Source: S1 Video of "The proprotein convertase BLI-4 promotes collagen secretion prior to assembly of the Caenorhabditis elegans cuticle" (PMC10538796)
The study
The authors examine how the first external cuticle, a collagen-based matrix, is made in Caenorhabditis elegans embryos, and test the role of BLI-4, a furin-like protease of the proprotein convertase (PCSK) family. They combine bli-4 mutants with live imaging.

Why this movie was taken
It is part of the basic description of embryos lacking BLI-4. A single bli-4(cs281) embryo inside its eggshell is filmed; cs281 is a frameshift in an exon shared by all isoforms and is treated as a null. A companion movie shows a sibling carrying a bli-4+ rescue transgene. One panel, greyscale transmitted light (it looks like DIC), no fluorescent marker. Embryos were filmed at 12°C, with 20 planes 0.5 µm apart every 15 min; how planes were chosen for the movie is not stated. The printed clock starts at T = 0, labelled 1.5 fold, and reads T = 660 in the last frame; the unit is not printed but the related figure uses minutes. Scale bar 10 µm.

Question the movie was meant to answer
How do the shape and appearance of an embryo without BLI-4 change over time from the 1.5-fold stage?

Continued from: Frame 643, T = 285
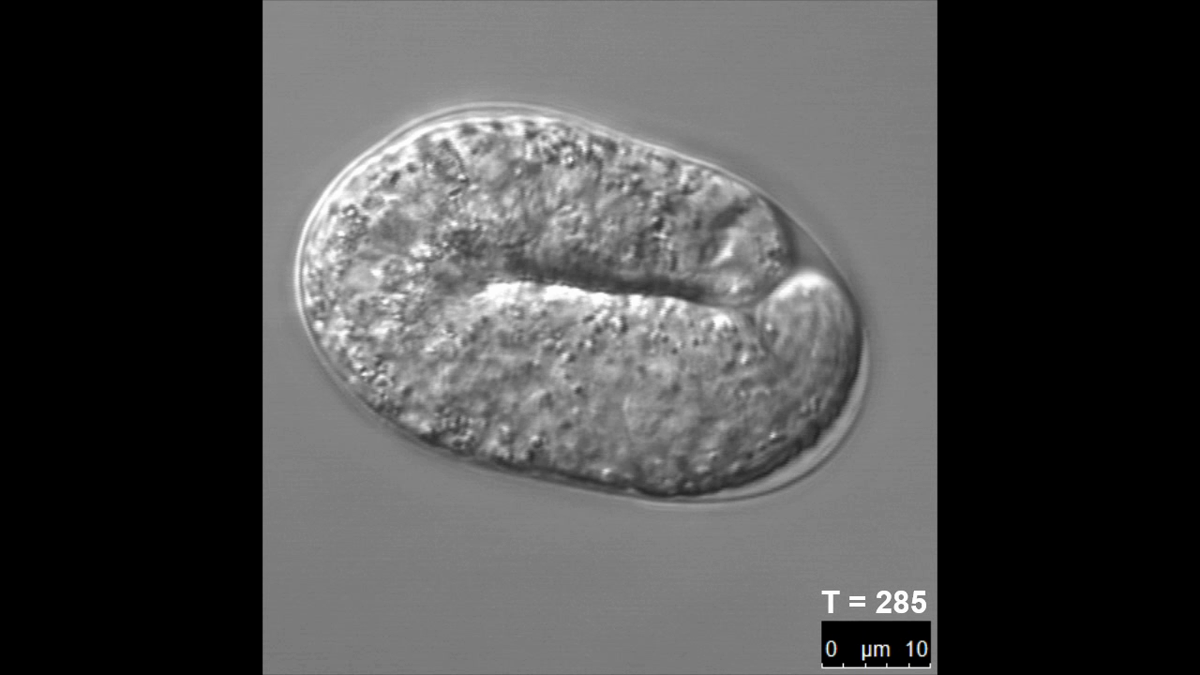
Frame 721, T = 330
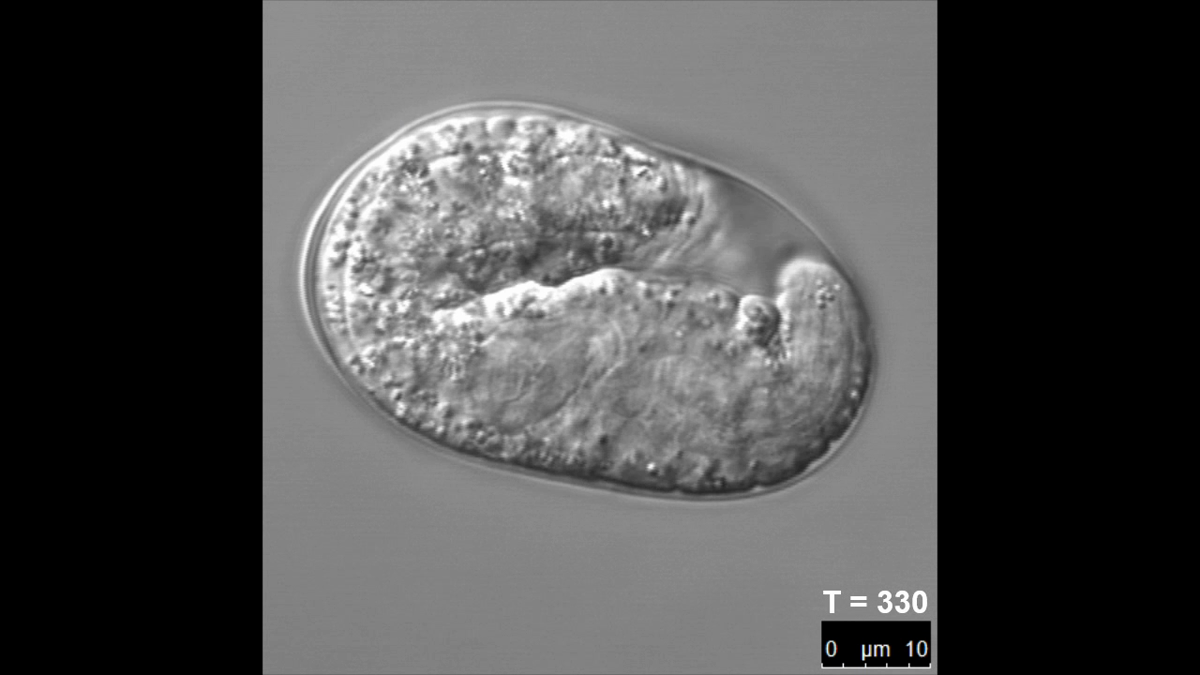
The embryo still bends and slides without zygotic BLI-4, but it goes on thickening and its surface is less even. The ventral limb reaches about 19 µm by T = 330, which fits continued loss of elongation. By T = 330 the upper limb's blunt end has drawn back or rolled out of focus, leaving a fluid-filled space crossed by fine curved lines, probably epidermal furrows. The ventral limb's bent tip barely moves after T = 315.

The granular, rounded knob first glimpsed at T = 270 is back behind that tip at T = 300, about 4–5 µm across, and sits in the notch there through T = 330. Unlike earlier knobs it persists in place, so it could be a local epidermal bulge or an extruded or dying cell; a fold in section remains possible. Block-like swellings line the cleft at T = 315, and its edge stays scalloped at T = 330. Bending could compress the epidermis this way, as could a shortening body or weak matrix support.

A large oval with a central line inside the ventral limb is probably pharynx, suggesting this is the head end. No open rupture is visible.

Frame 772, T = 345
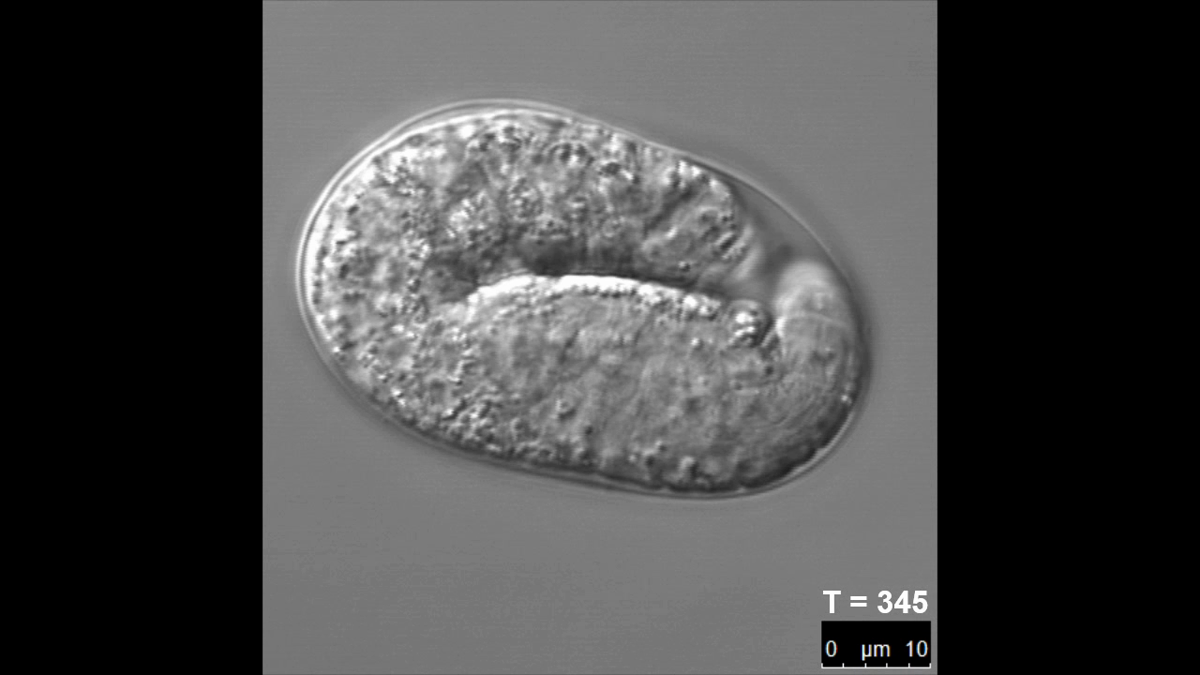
The embryo is still moving within its shell without zygotic BLI-4, and the uneven epidermal edge seen at T = 330 has partly smoothed, but the trunk has not thinned again. The upper limb's blunt end again reaches into the space near the bent tip, and the body now fills the fluid gap at the opposite pole. Sliding or rolling of the body fits both changes, so muscle probably still pulls on the epidermis, although a shift of focal plane could contribute.

The ventral limb's edge along the cleft has changed from scalloped to a smooth arc lined with small beads. This reversal suggests that the scallops themselves were buckling of the epidermis under bending. It does not show that the matrix is sound, because the limb remains about 19 µm thick. The beads may be furrows or granules.

The knob beside the bent tip remains in its notch, still about 4 µm across and containing a few coarse granules. Its persistence strengthens the case for a local bulge or a shed or dying cell, but does not separate them. The probable pharynx is no longer visible, so the head assignment stays tentative.

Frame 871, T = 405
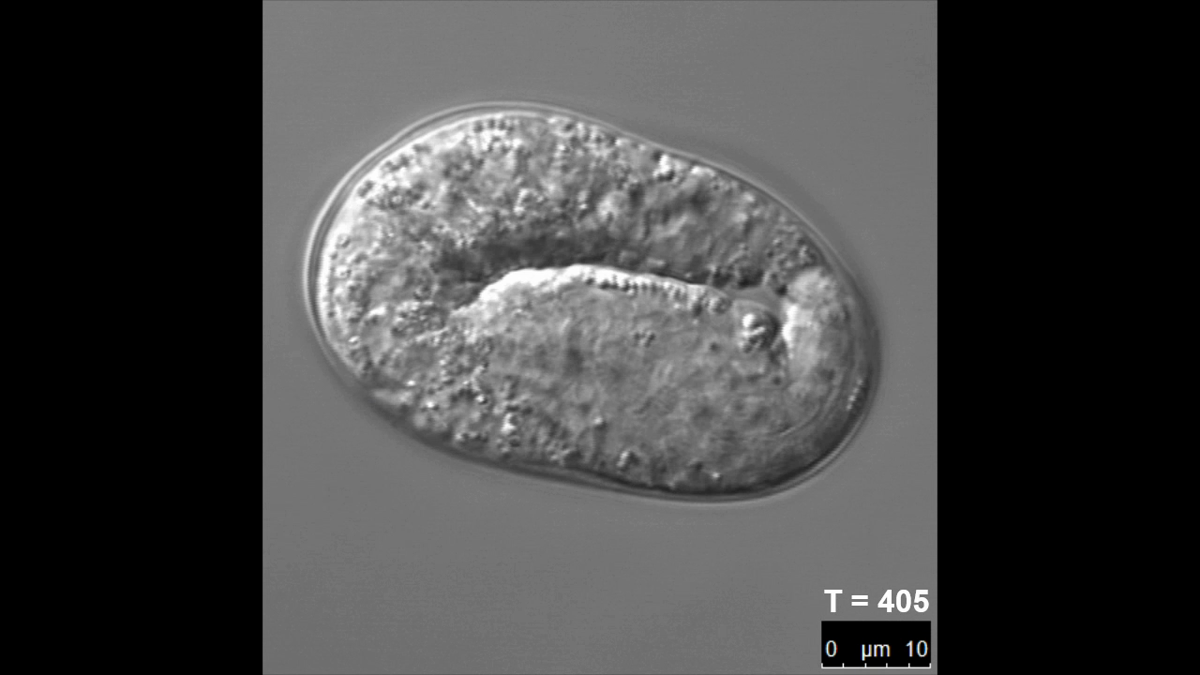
The embryo has largely settled into one posture, although it still shifts locally. The two broad limbs keep their arrangement from T = 345, whereas earlier they refolded every 15 minutes. Weaker muscle force is possible, but so is a thick body wedged in its shell. The ventral limb is now 19–20 µm thick, where it was 15–16 µm at T = 255, so elongation has probably partly reversed and is not being regained, with overlap as a lesser alternative.

The curled tip of this limb is the nose. At T = 375, and less fully at T = 390, paired lines run back from near its blunt end along its axis, as the walls of the buccal cavity and pharyngeal lumen would. The foregut can thus apparently form and acquire its lining without zygotic BLI-4. The lines are lost again by T = 405, when a slight roll or focal shift leaves a smooth outline. Smooth tissue within the ventral limb abuts granular, probably intestinal, cells, which supports pharynx there.

The upper limb, then probably the tail, advances after T = 360 and meets the nose by T = 405. The knob behind the nose persists, so a transient fold is unlikely; a bulge or shed cell remains possible. No open rupture is visible.

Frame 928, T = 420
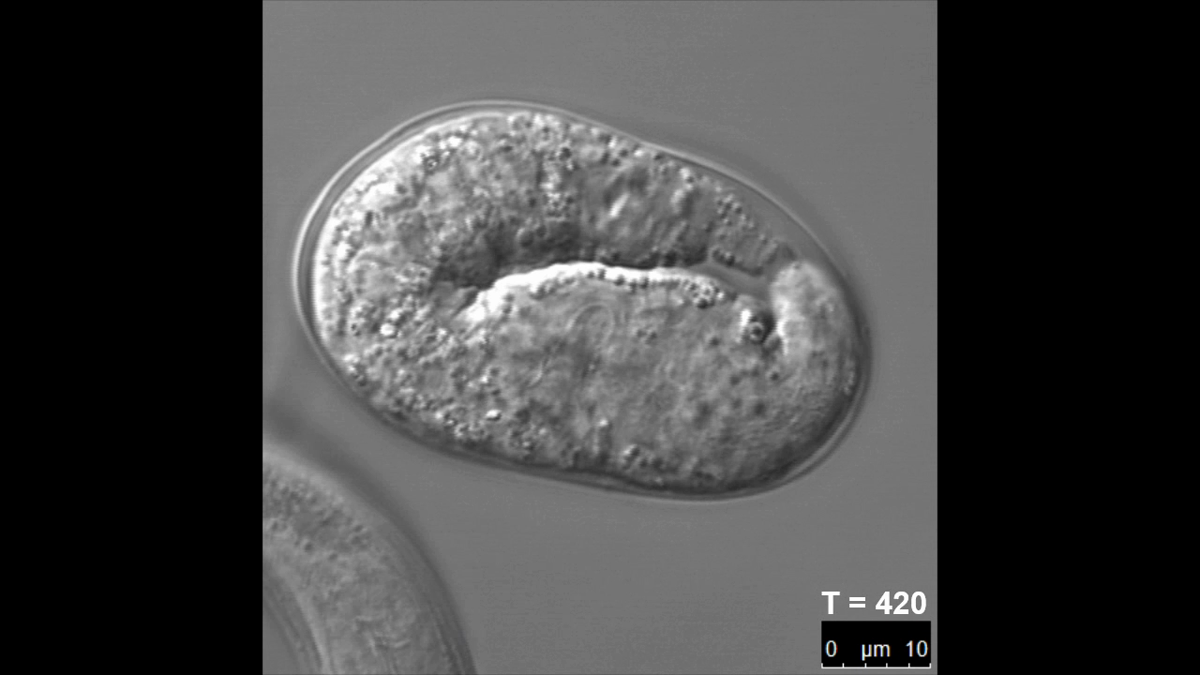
The embryo holds nearly the same folded posture, so its muscles now move the whole body little, though local shifts continue. The ventral limb still spans about 19–20 µm. A thick worm wedged in its shell, or weaker muscle pull, could explain this; either way there is no sign of renewed elongation.

The upper limb now narrows to a tapered end beside the nose, with fluid beneath it, as a tail in focus would. If this is the tail tip, head and tail nearly meet along a single fold, and the body is closer to two-fold than to the three-fold of the earlier label; some tail could still lie out of plane. The foregut lines are not in focus, and fine wavy lines cross the bend behind the nose, probably epidermal furrows. Concentric curves inside the ventral limb may be the back of the pharynx. The knob remains in its notch, about 3–4 µm across and ring-like, fitting a shed or dying cell as well as a bulge. No rupture is visible.

A second worm, probably a hatched sibling larva, has entered the field and may have nudged the eggshell.

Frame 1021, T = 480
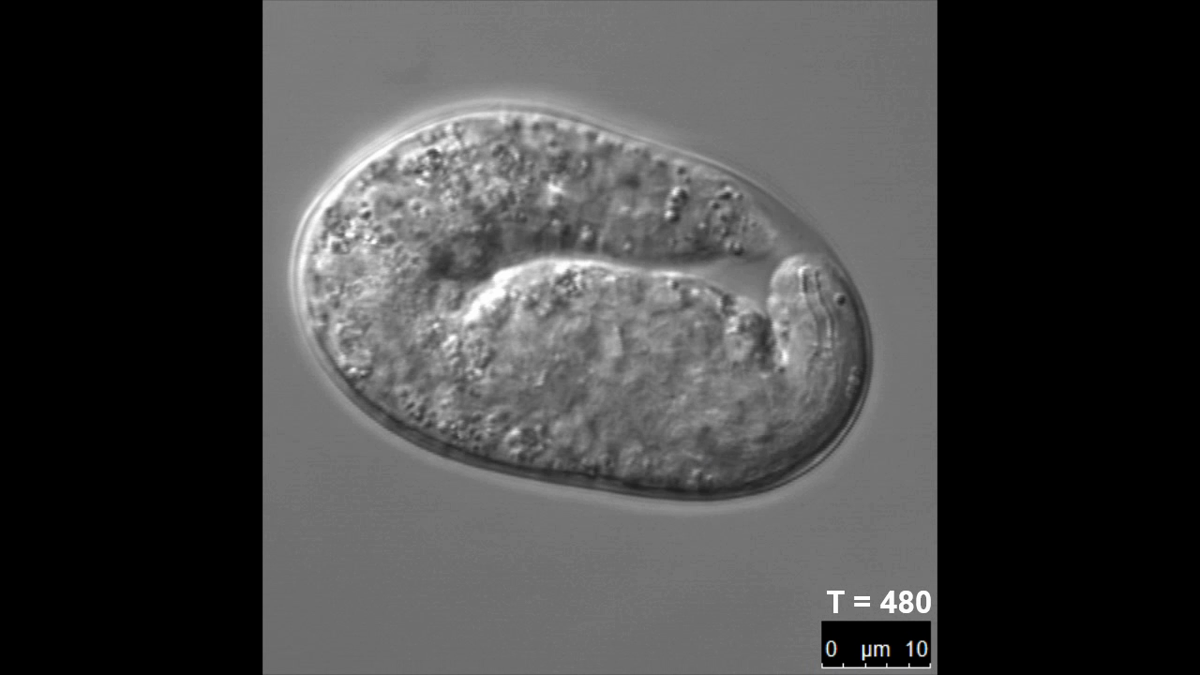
The embryo now holds a nearly fixed single fold, suggesting that its muscles no longer move the whole body much, or that a thick body is wedged in the shell. By T = 480 paired lines run back through the nose from a small bracket at its blunt end, more completely than at T = 375–390. They are probably the buccal cavity and front of the pharyngeal lumen, so the foregut still looks organised without zygotic BLI-4. A change of focus may have brought them back into view.

The small oval in the ventral limb at T = 435–465, beside granular intestine, is probably part of the posterior pharynx, and the tapering upper limb is the tail, which comes into focus reaching almost to the nose at T = 465.

The visible nose-to-tail path is therefore closer to two-fold than three-fold. With a narrow nose on a body still about 20 µm thick, this favours loss of earlier elongation, probably from poor matrix support, unless more tail lies out of focus. The lump behind the nose now merges with the body surface, favouring a bulge over a shed cell.

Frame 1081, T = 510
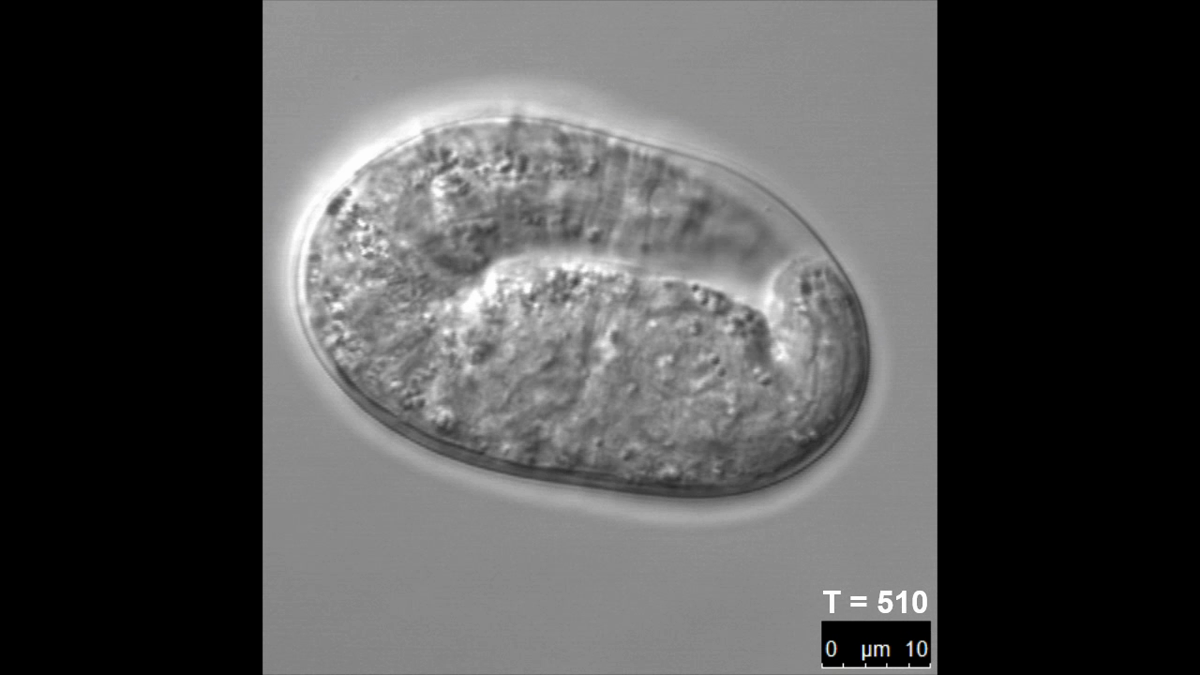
The embryo keeps its fixed single fold, so its muscles still do not move the body as a whole, whether because they are weak or because the thick body is wedged in the shell. The nose stays put, and its paired lines persist at T = 495, which strengthens their reading as buccal cavity and pharyngeal lumen. The trunk behind it remains about 20 µm thick, giving no sign of renewed elongation.

By T = 510 several bands run across the tail limb, and fine streaks fan out through the bend at the opposite pole. The bands are probably circumferential epidermal furrows or wrinkles, as a shortening body might form; the streaks could also be muscle. A clear shift of focus may simply have revealed both.

The blurred tail limb now fills much of the fluid wedge beside the nose, so some tail may have lain out of plane, making my near-two-fold length estimate less secure. The lump behind the nose stays joined to the granular body edge, again favouring a bulge. No rupture is visible.

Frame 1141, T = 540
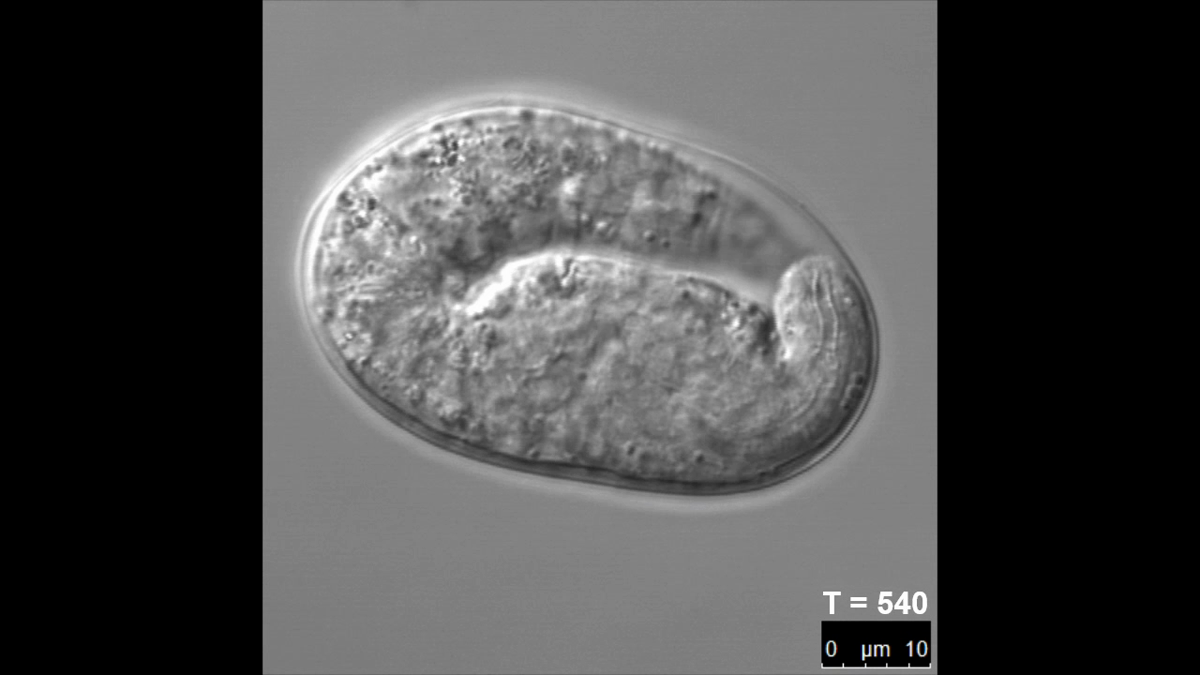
The embryo still holds its single fold, so whole-body movement remains minimal, but its foregut continues to look organised. By T = 540 two clear, slightly wavy lines run back from the nose tip and on into the bend of the head. These are most likely the walls of the buccal cavity and pharyngeal lumen, strengthening the view that the foregut can form without zygotic BLI-4. A focus shift or slight head roll probably revealed them, so the lining need not be newly made.

At T = 525 the tail limb comes into focus as a blunt, granular end just touching the nose, before blurring again. This partly restores my near-two-fold length estimate, although a thin tail tip could still lie out of plane. The trunk remains about 19–20 µm thick against a nose of about 9 µm, fitting lost elongation, probably from poor matrix support.

Fine streaks persist through the opposite bend, consistent with epidermal wrinkles or muscle. The lump behind the nose remains, and no rupture is visible.

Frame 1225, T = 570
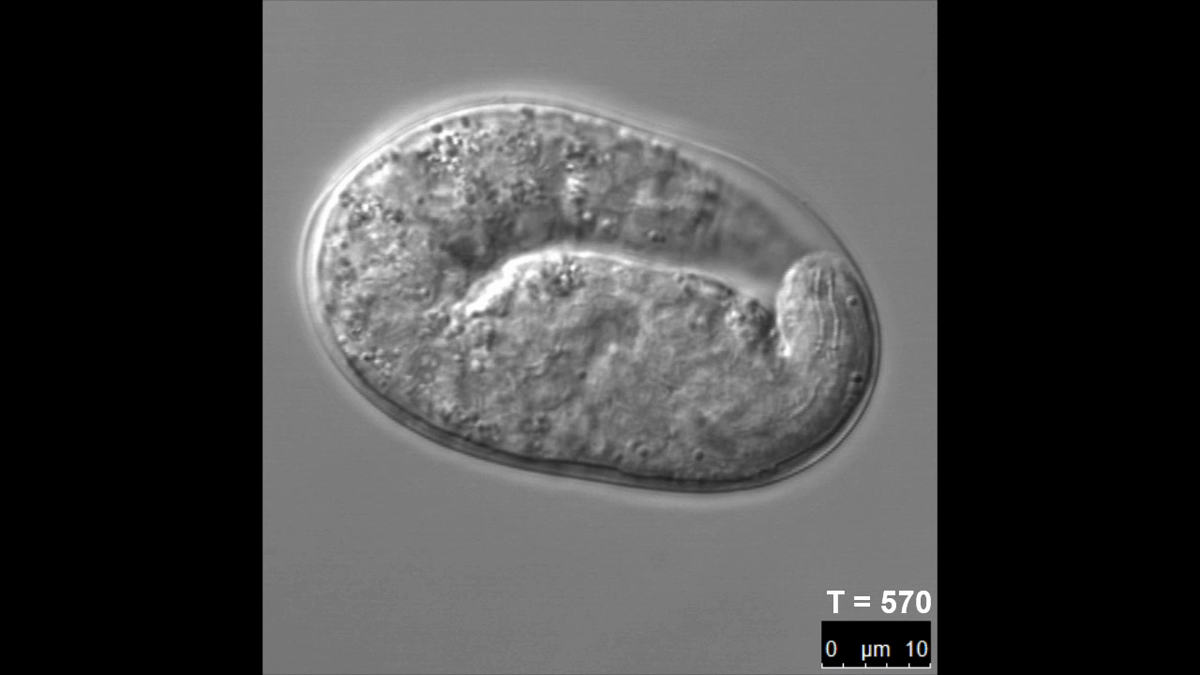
The embryo keeps its single fold and thick trunk, so nothing shows elongation resuming or the body moving as a whole. The trunk is still about 20 µm thick behind a nose of 8–9 µm, as expected if lengthening was lost and is not recovering, probably because the matrix cannot hold the shape.

Small internal changes continue. Granules stay clustered at the inner edge of the ventral limb, where a short crease lay at T = 540. Just deeper in the limb, at the level of the posterior pharynx, a faint shaded crescent a few micrometres long appears at T = 555 and is clearer at T = 570. It may be a small fluid space or a lumen coming into view, though a fold or a slight focus change would look similar at this contrast. The fine streaks in the opposite bend have also faded, so they are weaker evidence for lasting epidermal wrinkles.

At T = 555 the tail limb is in focus and tapers to the nose tip before blurring again, which supports the near-two-fold estimate. The foregut lines persist in the nose, so the foregut still looks organised. The lump behind the nose remains, and no rupture is visible.

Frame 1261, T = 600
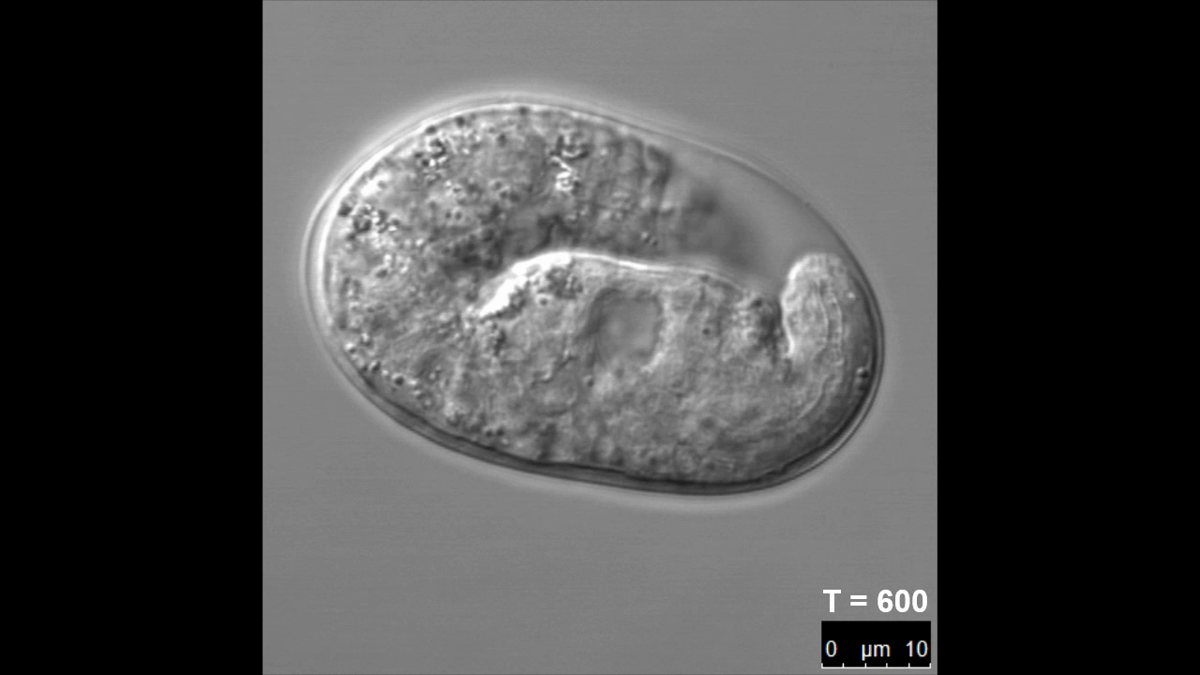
The embryo still shows no sign of re-elongating and is probably starting to collect fluid internally. Within the ventral limb, close to the inner edge and at the level of the posterior pharynx, the faint crescent of T = 570 becomes a smooth, granule-free oval by T = 585. By T = 600 it is sharply bordered and about 6 µm across. The even interior suggests a fluid-filled space. In other work, a blocked excretory duct or pore shows up in transmitted light as a bubble beside the excretory canal cell, as fluid backs up in the duct or canal (PMC4970718). A swollen excretory tube is therefore a plausible guess. A distended pharyngeal or gut lumen, a vacuole in a dying cell or pooled body-cavity fluid would look similar. Focus may exaggerate the change, although nearby granules stay sharp throughout.

At T = 585 the tail again tapers in focus to the nose, before dropping out of focus or drawing back. The tail limb's outer edge is scalloped at T = 600, fitting epidermal furrows on a shortened body. The trunk remains thick, foregut lines persist, and no rupture is visible.

